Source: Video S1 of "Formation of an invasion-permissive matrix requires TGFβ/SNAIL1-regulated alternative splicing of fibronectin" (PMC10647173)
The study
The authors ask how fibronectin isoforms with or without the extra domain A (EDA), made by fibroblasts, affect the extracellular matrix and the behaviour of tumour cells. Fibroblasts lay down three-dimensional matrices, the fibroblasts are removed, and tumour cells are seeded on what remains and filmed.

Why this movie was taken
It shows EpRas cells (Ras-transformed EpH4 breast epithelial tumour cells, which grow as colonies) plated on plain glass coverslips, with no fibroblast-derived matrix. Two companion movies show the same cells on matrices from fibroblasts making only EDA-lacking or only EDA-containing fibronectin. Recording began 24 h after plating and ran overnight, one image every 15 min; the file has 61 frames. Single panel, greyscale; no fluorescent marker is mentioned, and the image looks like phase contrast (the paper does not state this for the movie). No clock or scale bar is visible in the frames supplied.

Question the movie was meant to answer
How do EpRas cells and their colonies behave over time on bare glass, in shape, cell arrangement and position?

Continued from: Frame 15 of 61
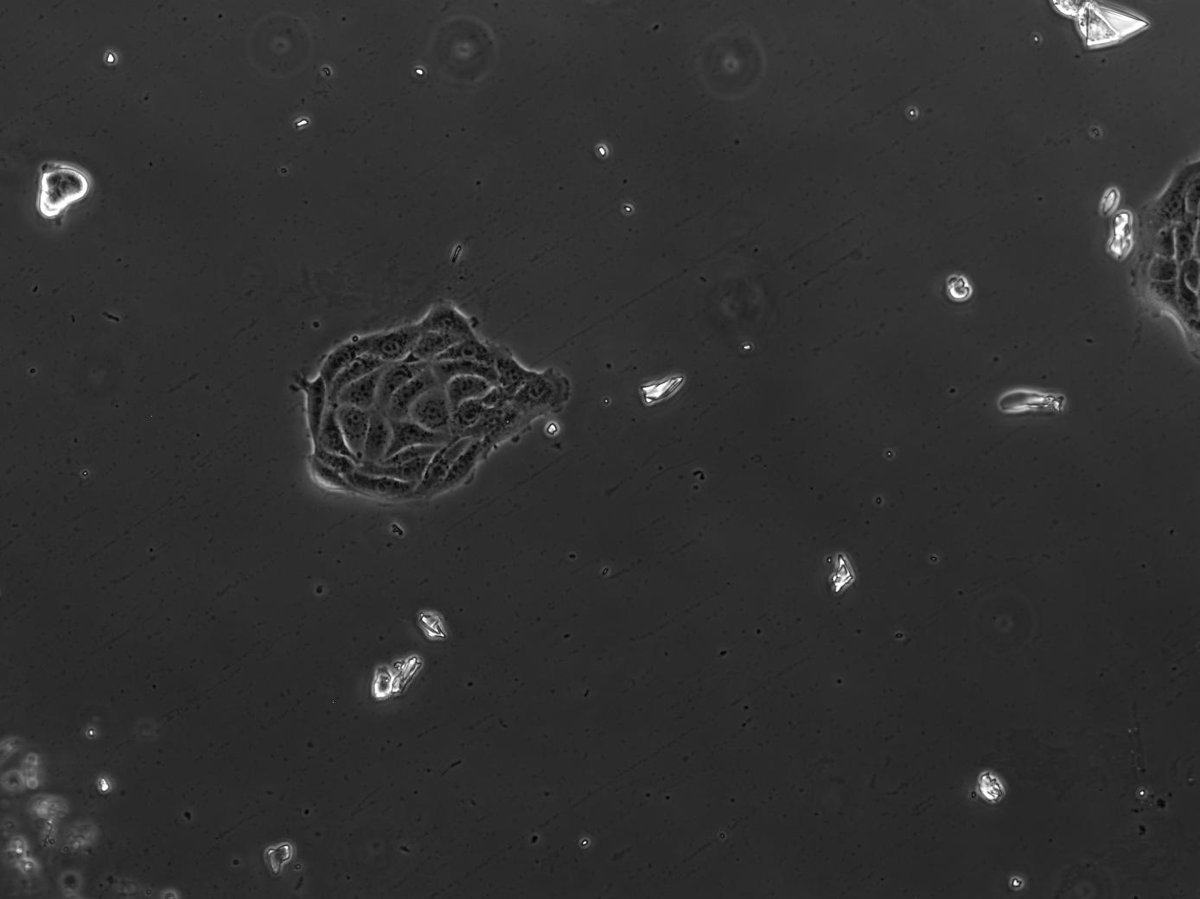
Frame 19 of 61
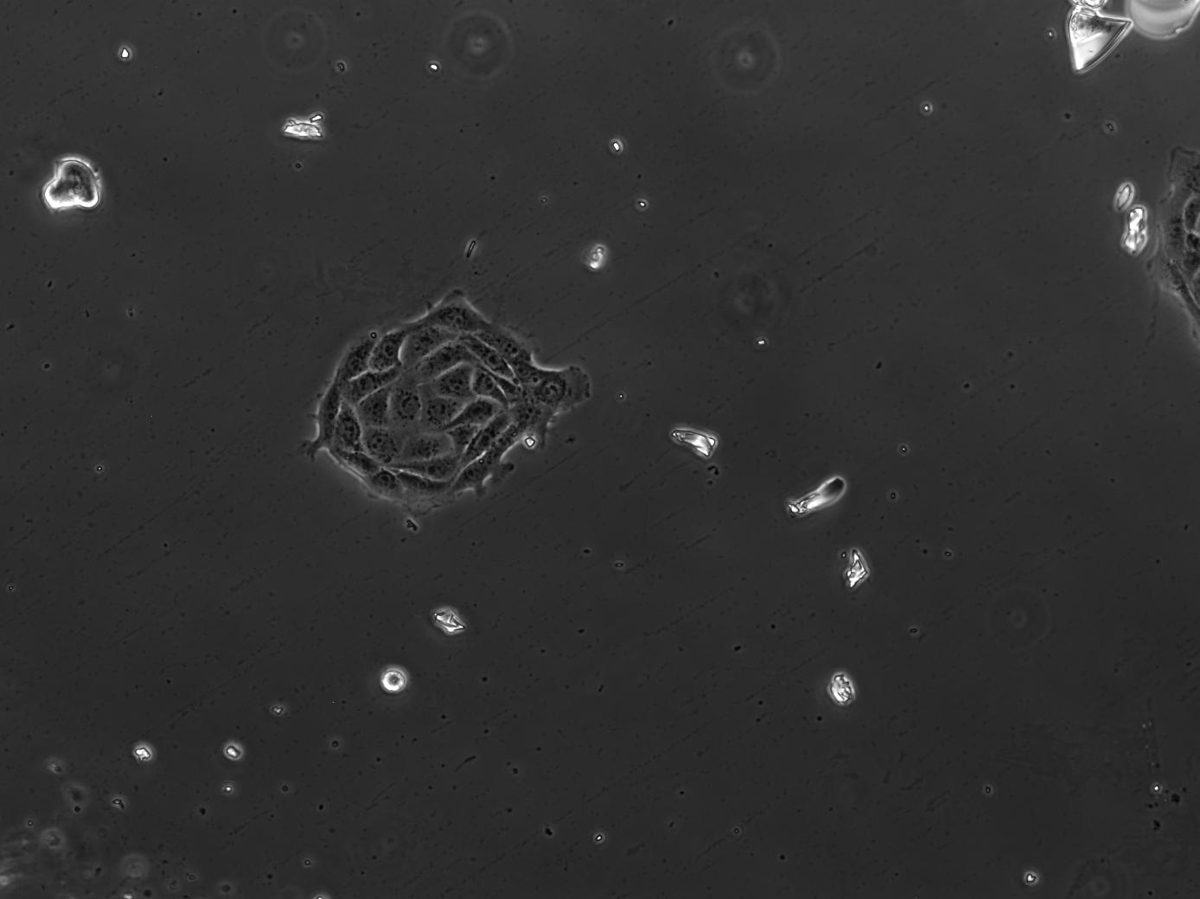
The rounded colony's core now rotates faster than at any earlier time, by about 40° in an hour at a third of the radius, while the rim turns only a few degrees and its upper corner stays anchored. Inside, curved, narrow profiles give way to broader polygonal cells even as the turning continues, so rotation does not need arc-shaped cells. Neighbours are probably aligning their crawling direction through their junctions, with the slip taken up by the thin, curved cells between core and rim.

The rim exchanges adhesion sites at the same time. A pointed tip on the flank opposite the lobed side corner gives way to another lower down between 30 and 45 min, a step in the same sense as the rotation. Its former site smooths over, suggesting that marginal cells released one adhesion and loaded the next.

The side lobe extends slightly, its cell spreading a broad lamella with a clear nucleus behind it, yet the cell remains joined to the sheet. Below it, the formerly straight rim becomes ragged with short protrusions. A small bright particle beside that rim moves inward over it in the last 15 min; actin retrograde flow could carry it, though chance drift is possible. Most of the irregular colony lies outside the field; its visible flank draws in locally, leaving fine threads, possibly retraction fibres.

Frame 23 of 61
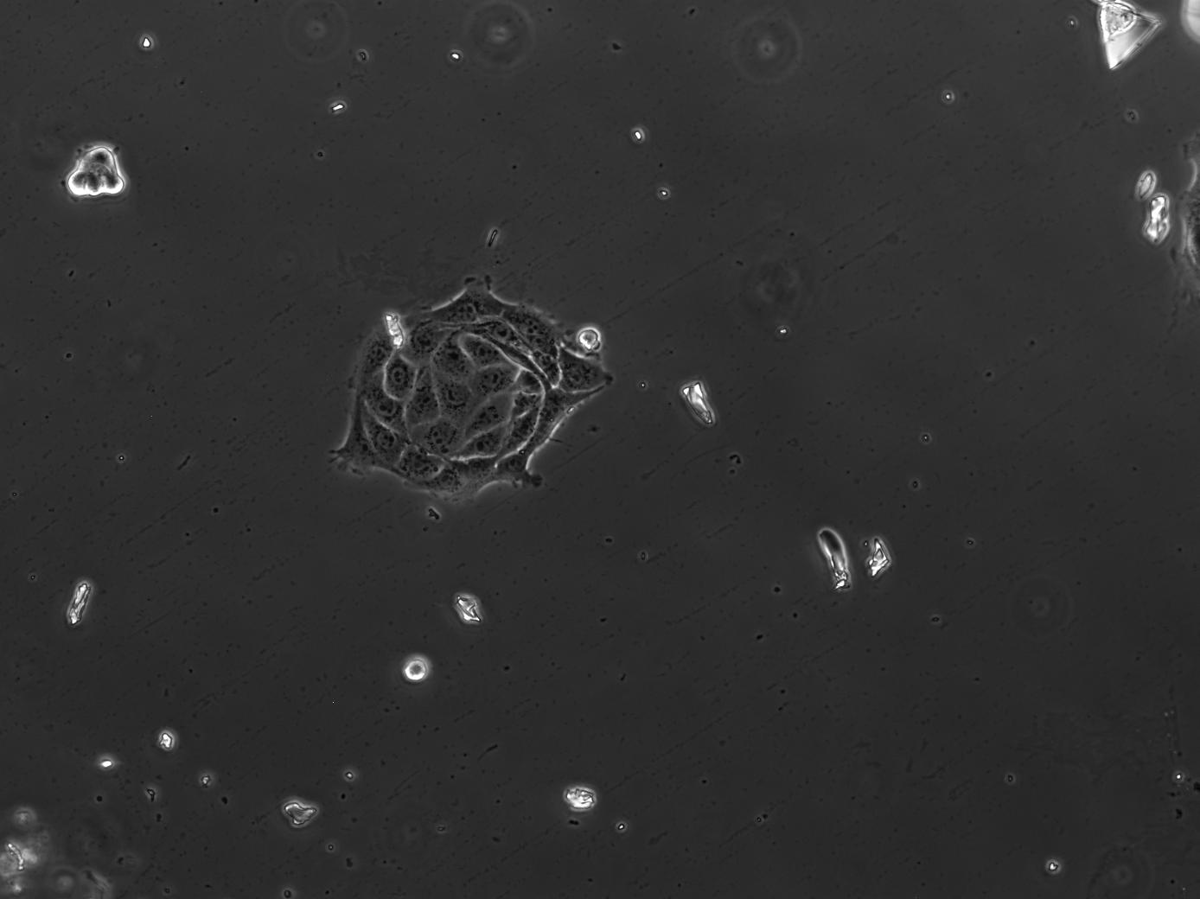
The rounded colony now rotates as a whole more than at any earlier time: in an hour the tissue out to about half the radius turns counterclockwise by about 20°, and even the margin follows by 8 to 15°. The pointed tip on the flank opposite the lobe shifts farther down and the lower corner shifts toward the lobe, both in the direction of the turn, so rim adhesions are stepping along with the sheet. Long, thin cells curve around the polygonal interior cells as it turns.

The colony also rebuilds its side corner by having a neighbouring cell bridge the gap beneath it, turning a one-cell lobe into a shared, tension-bearing point. The lobe's cell first narrows its broad lamella toward a point. The rim below then pushes out several narrow protrusions, and only in the last 15 min do these resolve into a long, taut edge reaching the lobe's tip. That tip has held its place on the glass, so the neighbour probably attached near an existing anchor before contracting. The upper corner holds too, and the colony does not travel.

The rim particle slipped back outward toward the lobe, which weakens my retrograde-flow suggestion. The two refractile bodies now on the margin drifted in from bare glass, so neither is a marginal cell rounding for mitosis.

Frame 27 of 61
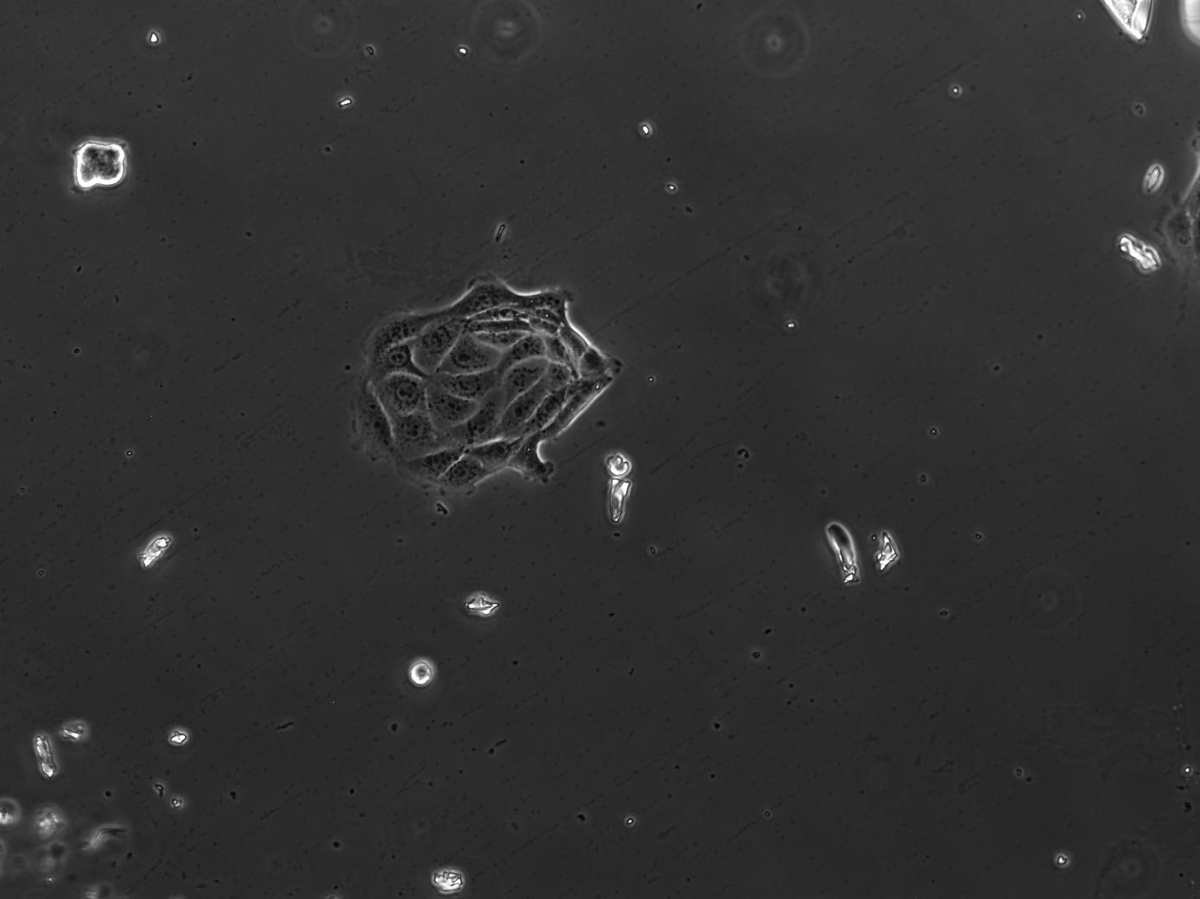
The side-corner cell has very probably divided inside the rounded colony, and the epithelium held its shape while that cell loosened its grip. The flat lobe cell first thickens and pulls back, becomes a bright oval by 30 min, and 15 min later two small, bright-edged bodies lie side by side in its place. By now they have dimmed and flattened behind the rim, as expected of daughters re-adhering, so this is the clearest division in this colony. The neighbour that bridged the gap kept its taut edge to the tip throughout, probably carrying the load while the mother rounded.

The rotation brakes over the same hour: the core still turns counterclockwise by about 5° per 15 min at first, but only by 1 to 2° at the end. The braking coincides with the division and with cells beside the straight rim converging on the tip, so a stronger anchor could be stopping the flow, but the timing alone does not show cause.

Around the margin, a new pointed corner forms between the upper corner and the tip, joined to the tip by a concave, tense edge. The pointed tip on the opposite flank is released into a smooth, thin lamella. The upper and lower corners and the side tip largely hold on the glass, and the colony still does not travel.

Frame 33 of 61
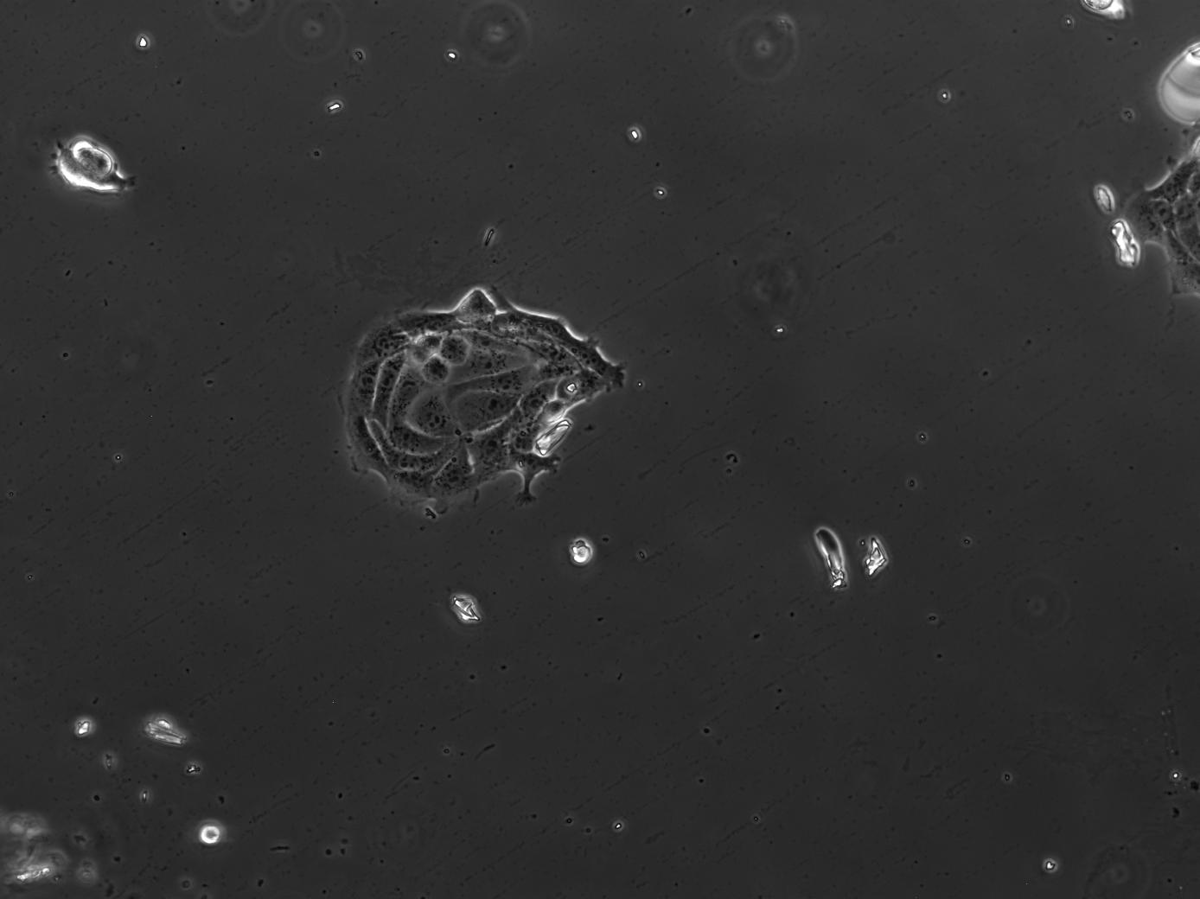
An interior cell of the rounded colony has very probably divided while still enclosed by its neighbours. It becomes a smooth, round profile, which 15 min later gives way to two round bodies of similar size pressed together. A third now lies beside them, which could be another rounded cell or a vacuole.

The colony's rotation has meanwhile nearly ceased: over 90 min the tissue at a third to half the radius turns by only about 5°, although single cells still shift. The polygonal cells around the new pair lengthen into nested arcs over the last 45 min, but with no net turning this swirl-like pattern is better read as local compression around the rounded cells, or as opposing shear.

The bridging neighbour releases its taut edge early, leaving a concave rim where a drifting refractile body lodges. Cells on the other side of the side tip draw into a long, smooth cable-like edge, probably taking over the load. The main corners largely hold, so the colony does not travel.

The irregular colony's visible flank advances over the glass toward it, though most of that colony remains hidden. An isolated refractile body, fixed in place, now extends short protrusions and is probably a living, poorly spread cell.

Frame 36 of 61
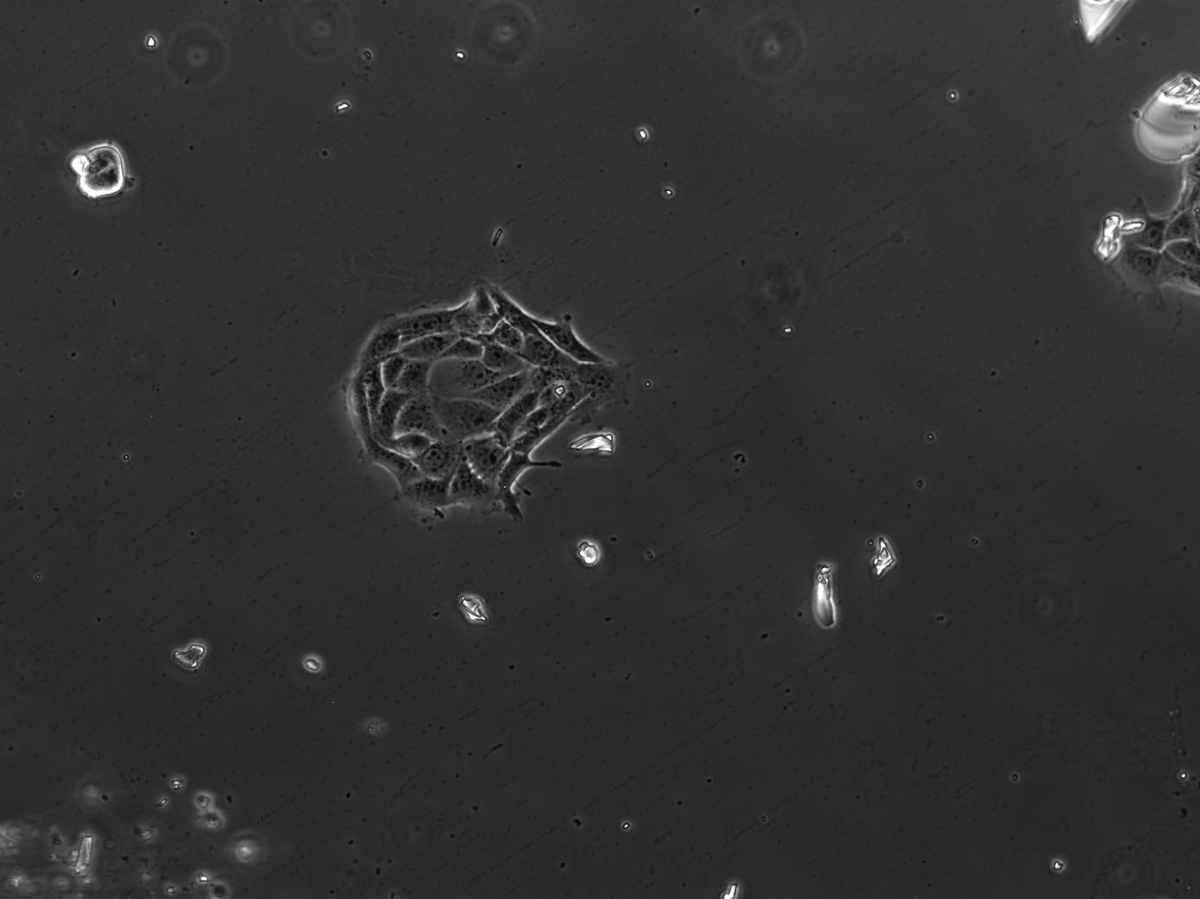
The rounded colony re-flattens its interior while a cell at its upper corner loosens its grip, so division-like shape changes keep rearranging a sheet that stays whole. The small round bodies inside lose their smooth outlines within 15 to 30 min and merge into polygonal cells, as re-spreading daughters would; the third body disappears among them too, and its identity stays unresolved. The nested arcs loosen around a broad, flat central cell. There is no sustained rotation in this interval: the core drifts back by a few degrees at most, and cells around it move in mixed directions.

The upper-corner cell rounds into a bright body within 15 min, then shrinks to a teardrop and dims into small profiles. Mitosis is likely, but no clear daughter pair appears.

The lodged refractile body drifts off, and elongated cells line up along the straightening rim there, while a new point splits the cable-like edge into arcs. Tension has probably been redistributed among new adhesions. The colony does not travel.

The irregular colony's flank advances farther behind a thin lamella. The isolated cell becomes compact, with one bleb-like bulge, and stays put.

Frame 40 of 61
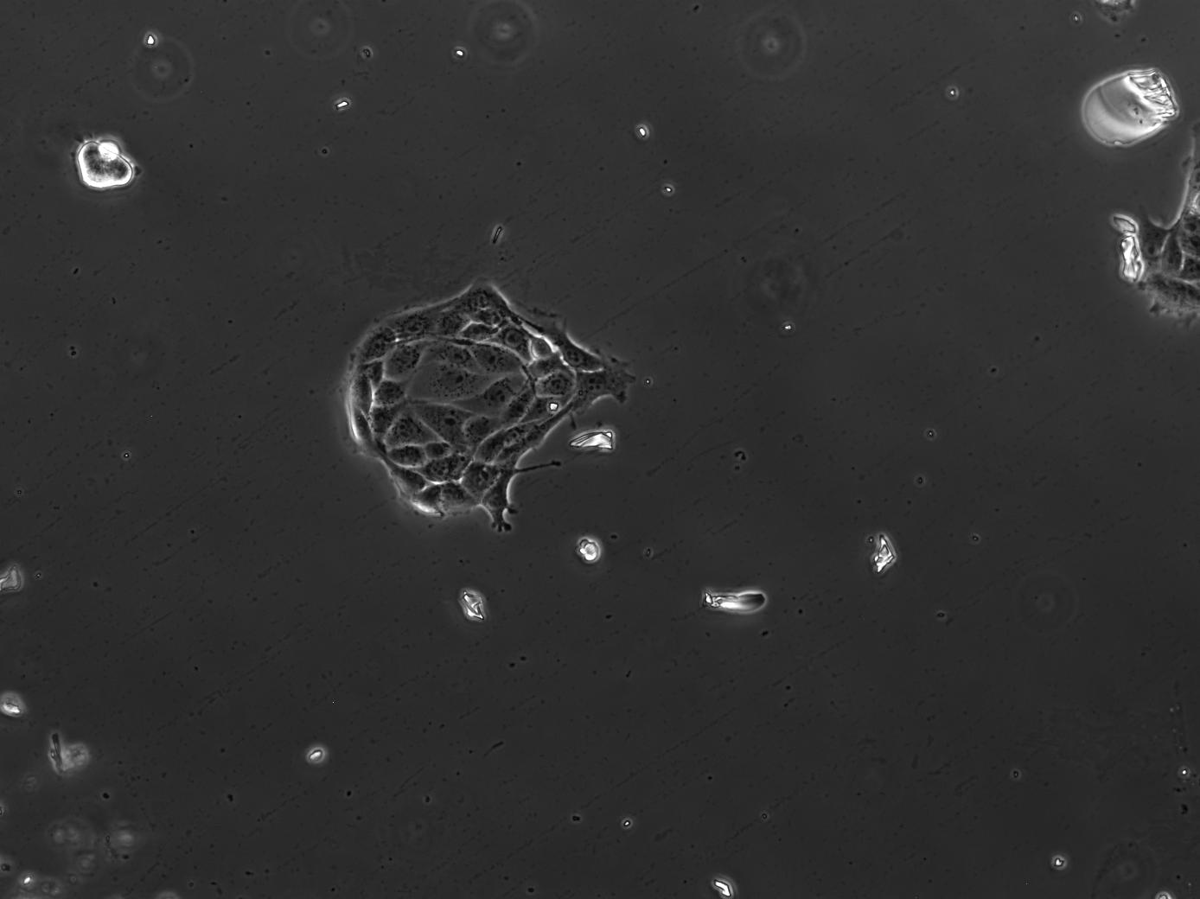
An interior cell of the rounded colony, near the lower flank opposite the side tip, very probably divides. It draws into a spindle, becomes a round body within 15 min, and by 30 min two round bodies lie side by side, one bright-edged and one dark; they then flatten into neighbouring polygons. Cells behind the cable-like edge also thicken, and one rounds up by 45 min before separating into smaller profiles divided by narrow, bright slivers, so a second division is likely there.

The side-tip cell spreads a toothed lamella outward, while a cell on the adjoining rim thins to a fine process whose end stays fixed to the glass. Protrusion and withdrawal therefore still balance without colony travel. The broad central cell persists, and the sheet shows no net rotation, so cells are dividing and changing shape without a shared direction.

The irregular colony's visible flank gives up part of its recent advance. Its broad, smooth lamella persists for 30 min, then frays into short spikes and draws back, probably because contraction overcame newer adhesions and left retraction fibres. The isolated cell's bleb-like bulge shifts around its margin while the cell stays put, which suggests active cortical contraction without effective spreading.

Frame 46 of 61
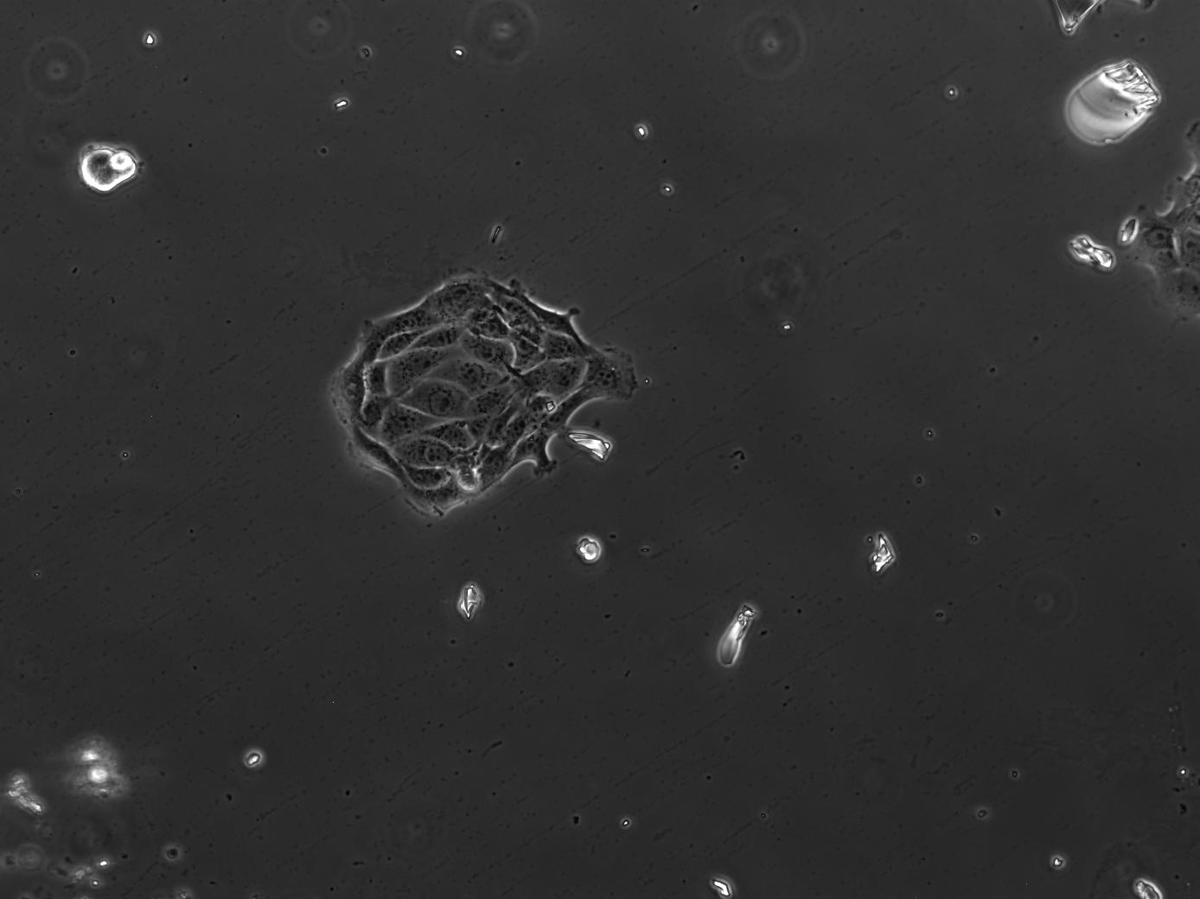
The rounded colony spreads and flattens rather than travels: the flank opposite the side tip turns from a thick, bright-edged rim into a thin lamella within about 45 min and advances, while the tip holds its place on the glass. Marginal cells there have probably shifted from contraction to actin-driven protrusion. Along the cable-like edge, the bright slivers fade and cells re-flatten around new short points.

On the adjoining rim, the lower spike shrinks away mid-interval. The fine process keeps its end fixed until, late on, the rim advances and a broader, short foot occupies nearly the same spot. Its cell probably used that adhesion to pull itself forward. The upper corner has now broadened into a rounded edge, so even this long-lived anchor site is temporary.

Broad interior cells with clear nuclei have repacked. The innermost cells drift first one way and then the other, and the tissue from half the radius outward does not turn, so collective rotation remains stalled. A small, bright, round body appears at the lower rim late on; mitosis, blebbing or cell loss is possible. The irregular colony's frayed flank regains a smoother lamella, and the isolated cell stays poorly spread.

